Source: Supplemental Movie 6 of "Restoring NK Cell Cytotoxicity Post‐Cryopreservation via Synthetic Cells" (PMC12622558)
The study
The authors culture human natural killer (NK) cells with activated T cells, or with synthetic cells (lipid-coated droplets, "SynT") carrying the cytokine IL-2 on their surface, and test NK cell movement and killing of tumour cells.

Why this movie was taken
It compares six NK cell pre-treatments, one donor. Target cells (by the assay description, human K562 leukaemia cells with the pCasper reporter) are embedded in 3D collagen; NK cells are added from above, 2 per target. pCasper is a GFP-RFP FRET pair cut by caspases: intact cells look orange-yellow, apoptotic cells green, and necrotic cells lose fluorescence. No NK cell label is described. Panels, top: NK alone; NK+CD4 (bead-activated CD4+ T cells); NK+SynT without coating. Bottom: NK+SynT with 30, 300 or 900 U IL-2. Co-culture lasted 24 h before the assay. Images every 20 min per the methods, 20x objective; no clock visible. Legend gives a 40 µm scale bar, not visible in the frames checked. Whether these NK cells had been frozen is unclear.

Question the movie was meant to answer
How do the number and colour of the target cells change over time, and does this differ between the six conditions?

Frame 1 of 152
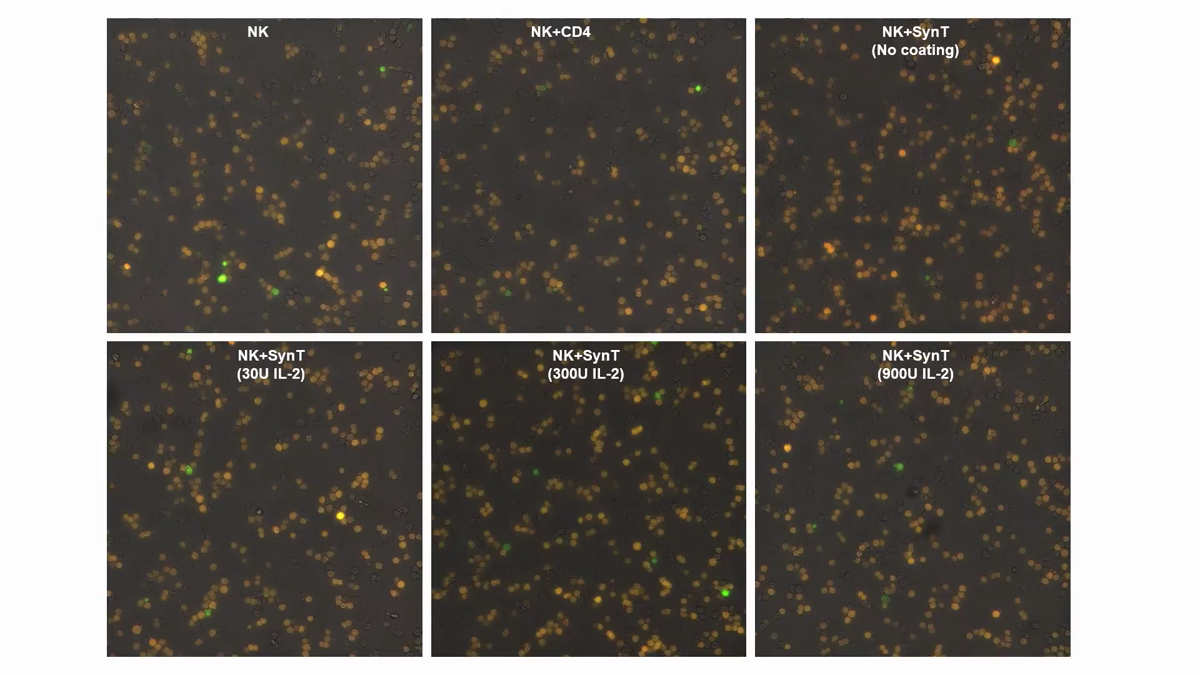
K562 leukaemia cells sit in collagen as prey for NK cells added from above, which must crawl down through the matrix and find them. K562 cells carry almost no MHC class I, so they barely engage the inhibitory receptors that restrain NK cells. In general, an NK cell that makes a firm synapse releases perforin and granzymes; granzyme B activates caspases, and death-receptor ligands can do the same more slowly. Caspases would then cut the pCasper linker and end FRET, while membrane rupture would let the reporter leak out. IL-2, which activated CD4+ T cells secrete and SynT present on their surface, is known to raise NK cytotoxic protein content and motility through STAT5. The experiment asks whether IL-2 on a droplet can replace the T cell, and at what dose.

At the start, killing has scarcely begun: in all six conditions most targets are round, scattered singly or in small clusters, and hold intact pCasper. The few cells per field with cleaved reporter probably reflect background death from culture and embedding, though early NK hits cannot be excluded. Many unlabelled cells are round and about as large as the fluorescent targets, so they are probably K562 without detectable reporter rather than NK cells, which are smaller; their deaths would go uncounted. Baseline reporter tint and target density differ somewhat between panels, so each condition is best judged against its own start.

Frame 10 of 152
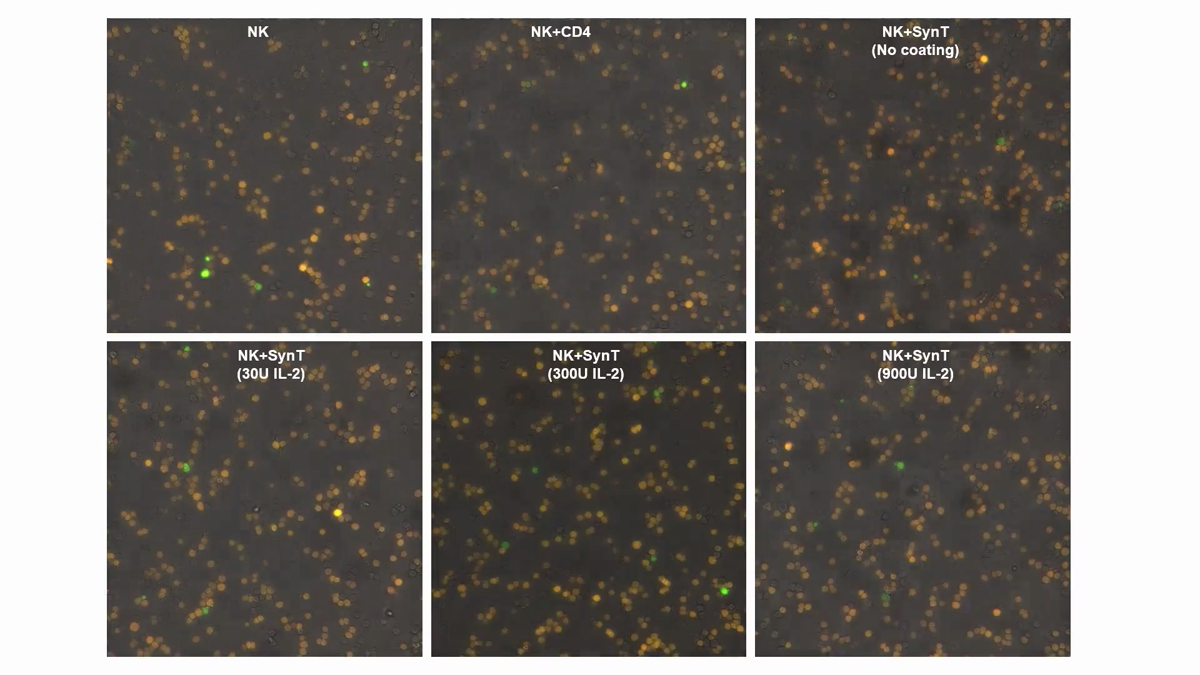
Killing has not visibly begun in any of the six conditions. Nearly all targets keep intact pCasper, and the few apoptotic cells are the ones present at the start. Those cells are still fluorescent, so their membranes still hold the cleaved reporter. With no new cases beside them, they fit background death better than a first wave of NK hits.

The targets within each panel shift together and keep their neighbours, most clearly in NK alone. This is gel or stage drift, not migration, and the collagen is holding the non-adherent K562 cells in place.

A lag is expected: NK cells must enter the matrix, find a target and form a synapse before caspases cut enough reporter to detect. Once a hit lands the enzymes are quick, with caspase-3 following granzyme B by about 6 minutes in other NK targets [PMC6092488], so entry and search are probably the slower steps. The frames cannot show this, because NK cells are unlabelled and unlabelled cells have become harder to see. The opening image is held for nine frames, so this interval is probably a single 20-minute step, too short to separate the IL-2 doses.

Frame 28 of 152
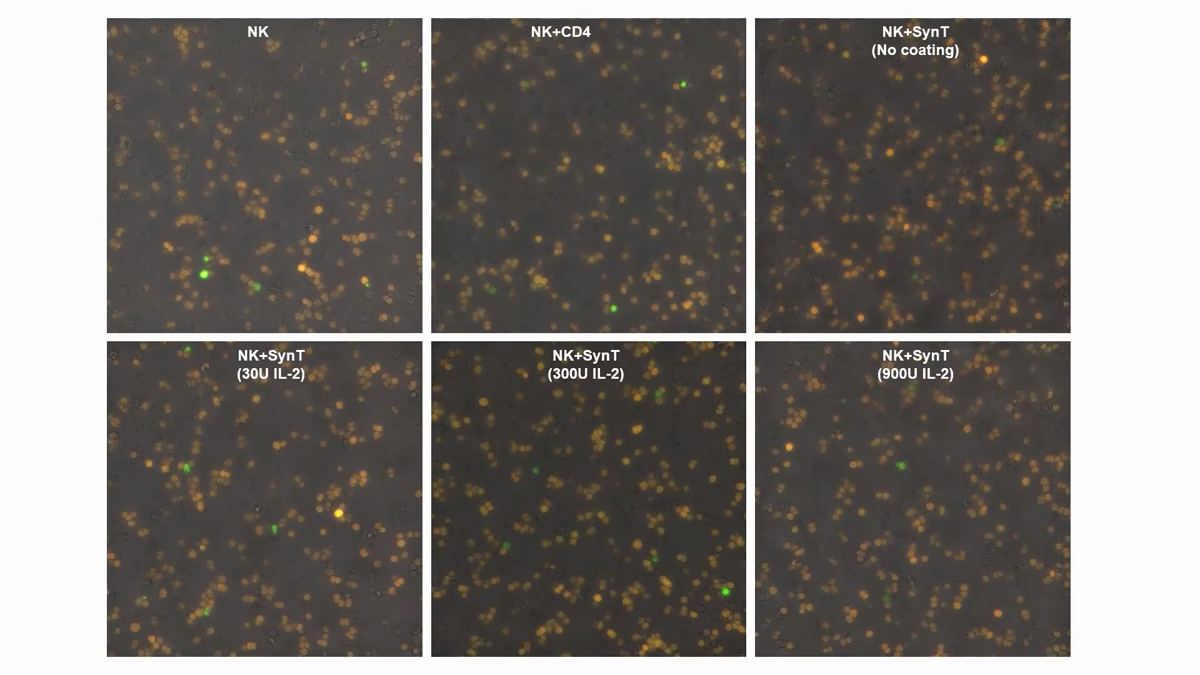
The first new apoptoses have appeared, but as isolated hits rather than a wave. In NK+CD4, one target near the lower edge switches from intact to cleaved pCasper late in the interval, and in the 30 U IL-2 panel another does so early on; both stay switched. Caspases are therefore active in these cells while their membranes still retain the reporter. Granzyme B from an NK synapse would explain this, but with NK cells unlabelled, and background death present from the start, single events cannot be assigned to killing.

In NK+CD4, several other targets also look shifted toward the cleaved state at the end. The panel's background darkens at the same moment, so part of this may be imaging; real cleavage should persist and spread cell by cell.

The other four conditions show no clear new wave, and targets are not obviously being lost. The older apoptotic cells mostly remain fluorescent, so membrane rupture lags well behind caspase activation. IL-2 dose has no readable effect yet.

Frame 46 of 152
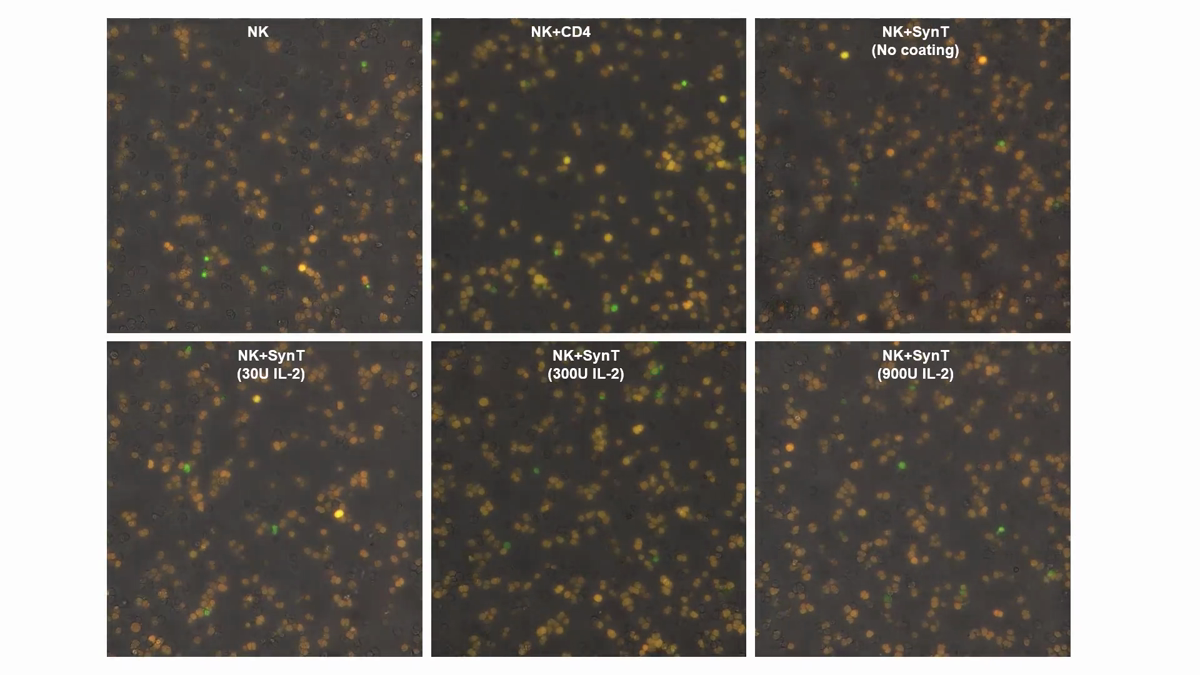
Some targets that died early are now losing their reporter, while new deaths remain scattered but are most frequent in NK+CD4. There, single targets at the left edge, below the middle and at the upper left corner switch to cleaved pCasper one after another, hours apart rather than as a wave.

In the 300 U panel, the bright apoptotic target near the lower right corner loses its signal within one or two images (roughly 20 to 40 minutes) mid-interval. In NK alone, the brightest one collapses to a small dim remnant at the end. The likely cause is secondary necrosis: in other pCasper targets a sudden loss of both signals follows apoptosis [PMC9043813], though drift out of focus could also hide a cell. Counting only apoptotic cells would therefore miss earlier deaths.

In the 900 U panel, a target right of centre newly shows cleaved pCasper. Single targets in the uncoated and 30 U panels become brighter and yellower, which could mean early cleavage, reporter concentrated in a shrinking cell, or simply a signal near the display's limit.

The broad tint shift in NK+CD4 has persisted, but most of those targets have not become fully cleaved, and the panel's darker background still confounds it. Most targets survive in every condition, so no ranking of the pre-treatments is justified yet.

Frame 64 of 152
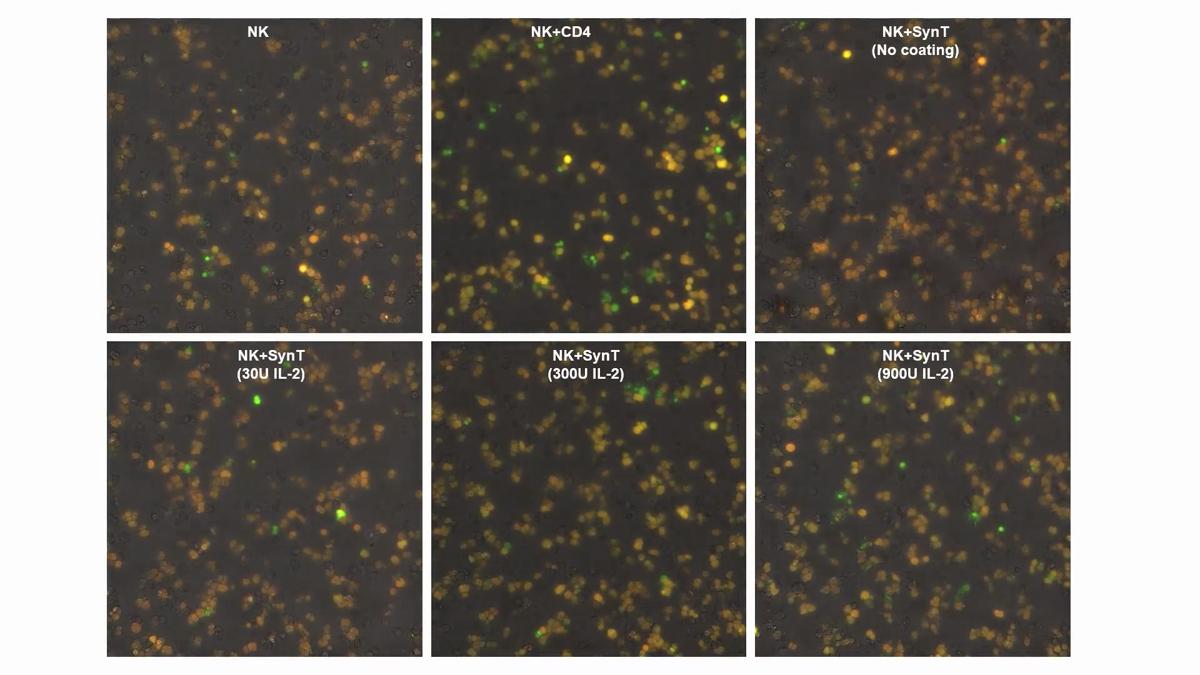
Killing now looks like more than background in NK+CD4, where cleaved pCasper appears in many targets across the field, including a loose group in the lower half. Because individual cells switch fully while neighbours stay intact, imaging alone cannot explain it. NK cells arriving and delivering granzyme B one target at a time would fit, though the contacts remain unseen.

The 900 U panel follows only slightly behind: targets toward the lower right gain cleaved reporter early in the interval, a small group left of centre becomes apoptotic about two-thirds through, and another target right of centre at the end. By now roughly 14 apoptotic foci are visible in NK+CD4 and 11 at 900 U, against 6 or fewer elsewhere. At 900 U the reporter looks broken into pieces, as expected from blebbing. Many other targets there also turn yellower, which could be partial cleavage or a change in imaging. At 300 U, apoptotic cells increase mainly near the top.

At 30 U, the two bright yellow targets each switch to cleaved pCasper within about one image of 20 minutes, one shortly after the other, so that state can precede full cleavage. The comparable uncoated target has not switched. NK alone and uncoated SynT show few new deaths, but the IL-2 doses cannot yet be ranked.

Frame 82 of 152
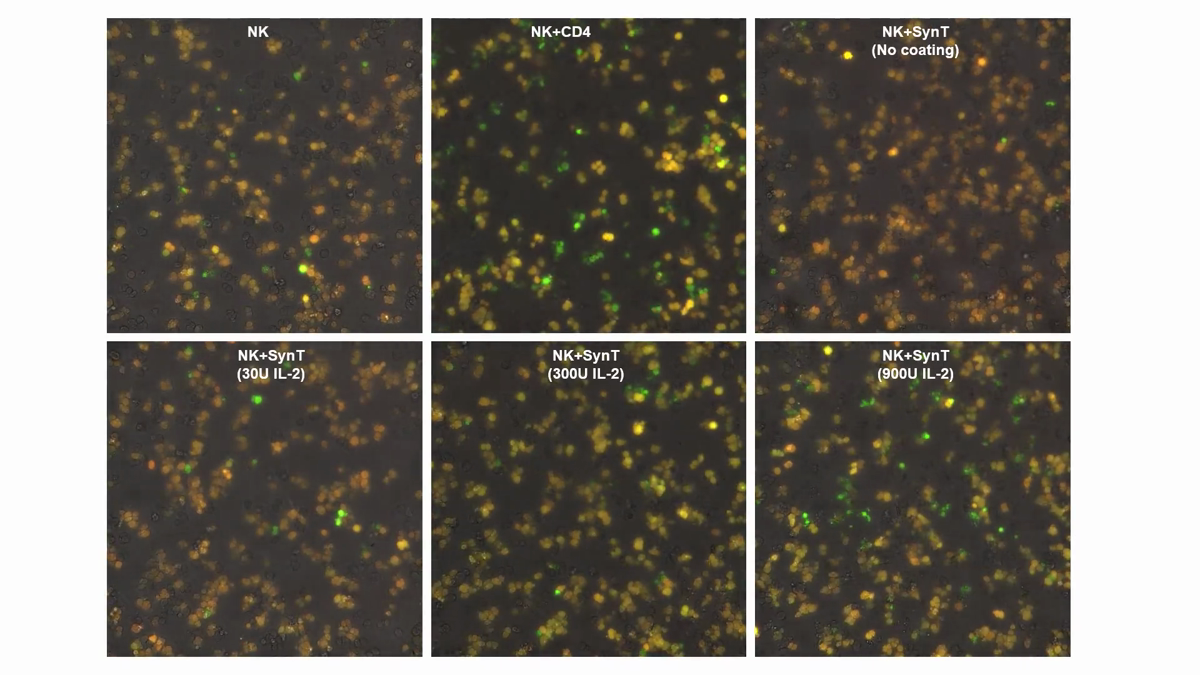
Killing is now spreading fastest in NK+CD4 and at 900 U, where apoptotic foci roughly double to about 30 and 26. In NK+CD4, targets in the middle and lower field switch one after another to cleaved pCasper, and the gaps between intact targets there are widening, probably as dead cells leak their reporter. At 900 U, the small group left of centre grows into a broad patch of apoptotic cells and fragments, with further hits scattered elsewhere. Serial killing would fit, since an IL-2-activated NK cell can kill about four targets [PMC1828617], but so would several NK cells converging; contacts remain unseen.

Surviving targets appear to be multiplying meanwhile: one small group near the middle of NK+CD4 reaches four cells, and unlabelled, target-sized cells in NK alone form small clumps. Target number thus reflects growth as well as death.

The other doses lag. At 300 U, the group near the top persists and only isolated targets join it; at 30 U, one dying cell gains a second cleaved body beside it, either a fragment or a neighbour. NK alone and uncoated SynT add very few.

The bright yellow state has more than one outcome: one such target in NK alone turns greenish, as expected for cleavage, whereas one in NK+CD4 vanishes between two images without a visible switch, suggesting rapid rupture or loss of focus.

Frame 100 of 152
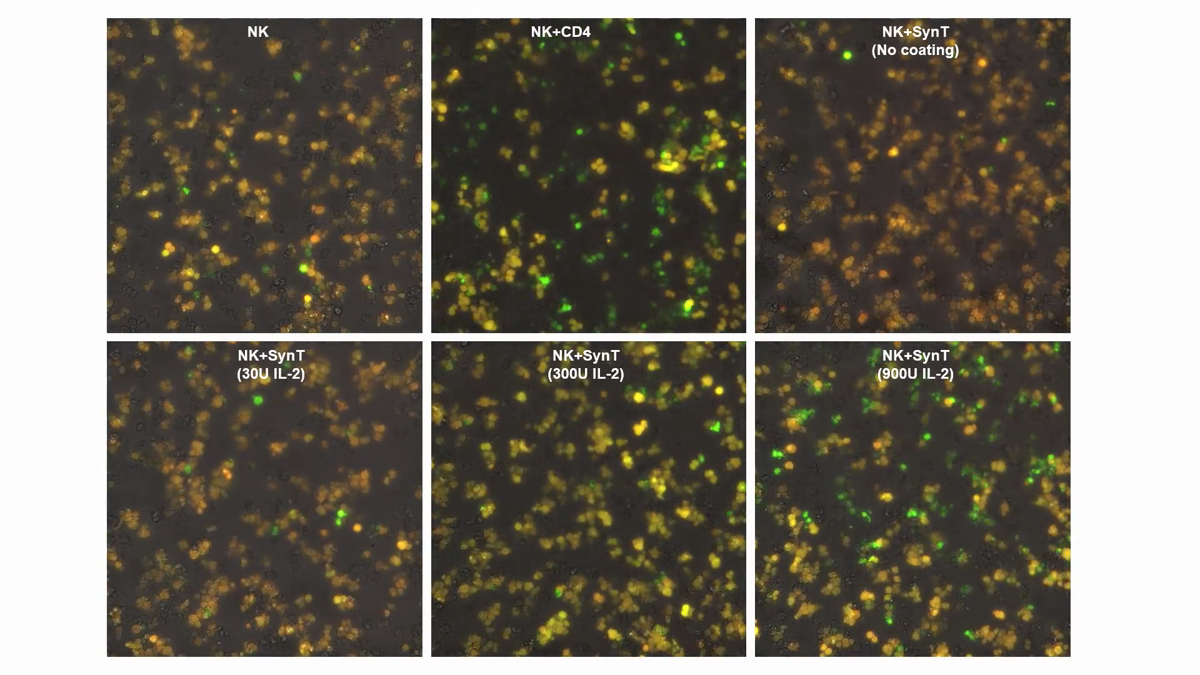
Killing at 900 U is now multifocal and has caught up with NK+CD4, with roughly 50 apoptotic foci visible in each. At 900 U, groups of apoptotic targets appear first at upper left, then below the original central patch, and late at the left and right edges. Separate foci within tumour-cell clusters would fit NK cells working locally and hitting several neighbours, although no contacts can be seen. Many cleaved targets are fragmented, as expected in late apoptosis.

In NK+CD4, cleaved pCasper persists through the middle and lower right while intact targets thin out, so conversion and reporter loss are running together. One bright yellow target near the centre collapses to a speck without a visible apoptotic stage, perhaps by rapid rupture.

At 300 U, one bright yellow target switches early and abruptly, then looks broken up, but the group near the top fades, so deaths are not accumulating as at 900 U. The bright uncoated target near the top also switches and stays cleaved, again linking that state to dying. NK alone, uncoated and 30 U otherwise show few new deaths, while their target clusters enlarge, probably by division. Dose dependence is emerging, but from one field per condition.

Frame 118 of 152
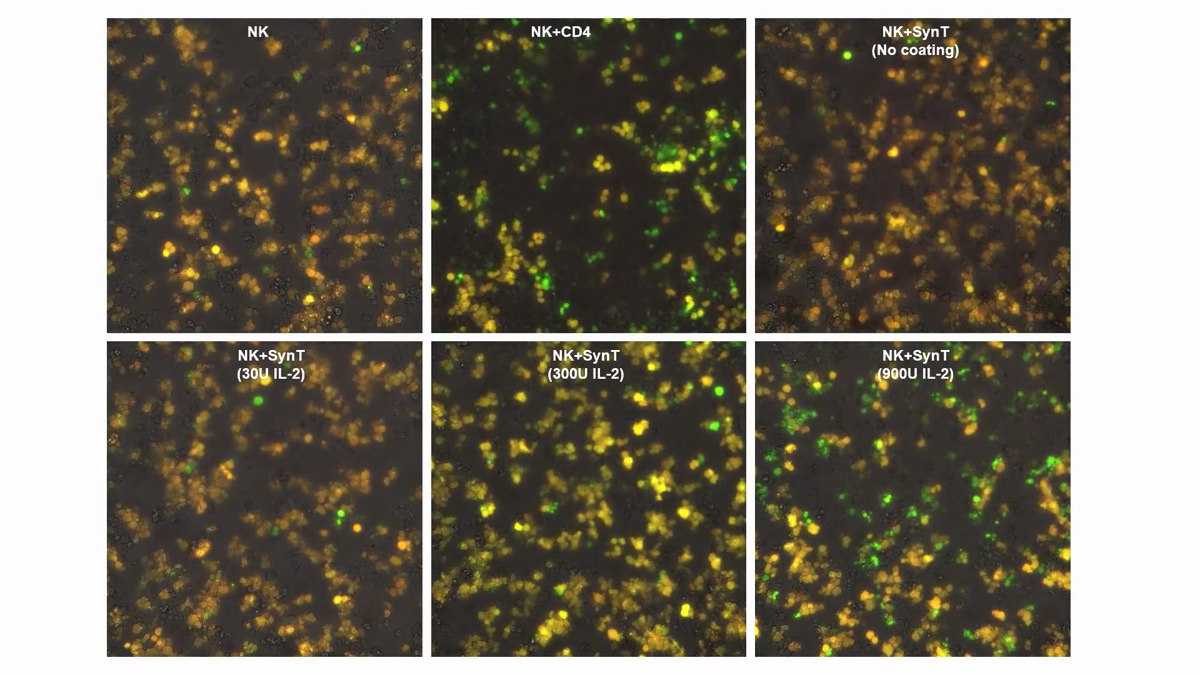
Killing in NK+CD4 and at 900 U continues by clearing clusters locally, while reporter loss now visibly offsets new caspase activation. In NK+CD4, apoptosis expands late in the interval through the target cluster right of centre, and another group gains cleaved pCasper at upper left. Meanwhile the apoptotic targets in the middle and lower field fade or shrink, probably as their membranes fail. At 900 U, the upper-left focus spreads into a patch of dim fragments and the groups at the centre and right edge persist, as expected when apoptotic bodies form and leak.

At 300 U, a bright yellow target near the upper right switches fully about midway and stays cleaved, and a small apoptotic body appears left of centre late on. These are still single events amid mostly intact targets.

NK alone loses its brightest apoptotic cell and gains one near the top, whereas the uncoated panel's cleaved cell persists, so time to rupture varies widely. Uncoated and 30 U gain few deaths, but their intact clusters keep growing, as do those in NK alone and at 300 U; probably K562 division outruns the killing there. In NK+CD4 the fluorescent area hardly rises. The gap between 900 U and the lower doses therefore holds, in these single fields.

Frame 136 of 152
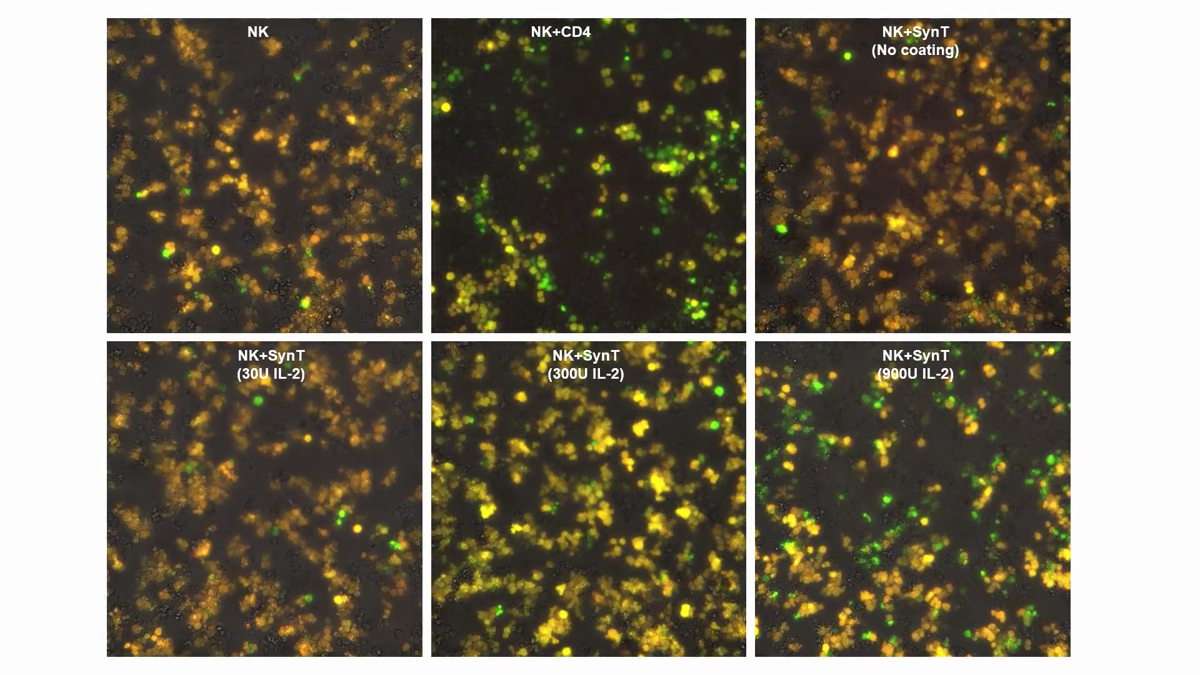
Basal death continues without IL-2, while NK+CD4 and 900 U are still killing but losing their dead cells to reporter leakage. In NK alone, a bright yellow target at lower left switches to cleaved pCasper about midway, and others at the left and near the bottom turn greenish. A bright uncoated target near the left edge also switches fully and stays so. Unstimulated NK cells can kill K562, so slow NK killing is plausible, but spontaneous apoptosis would look the same. These few deaths do not hold back growth: clumps of labelled and of unlabelled, target-sized cells both keep enlarging.

In NK+CD4, a cluster at middle left, largely intact before, now holds mostly dim cleaved reporter, and the lower-right group converts further. At 900 U, the upper-left focus dims and breaks up as new apoptotic targets appear at lower right. The number of visible apoptotic foci stays almost flat in both conditions despite these new cases, so it increasingly understates cumulative killing.

A few small cleaved bodies appear at the right edge at 30 U, and one at lower left at 300 U. Most targets survive at both doses, so neither yet stands clearly above the controls.

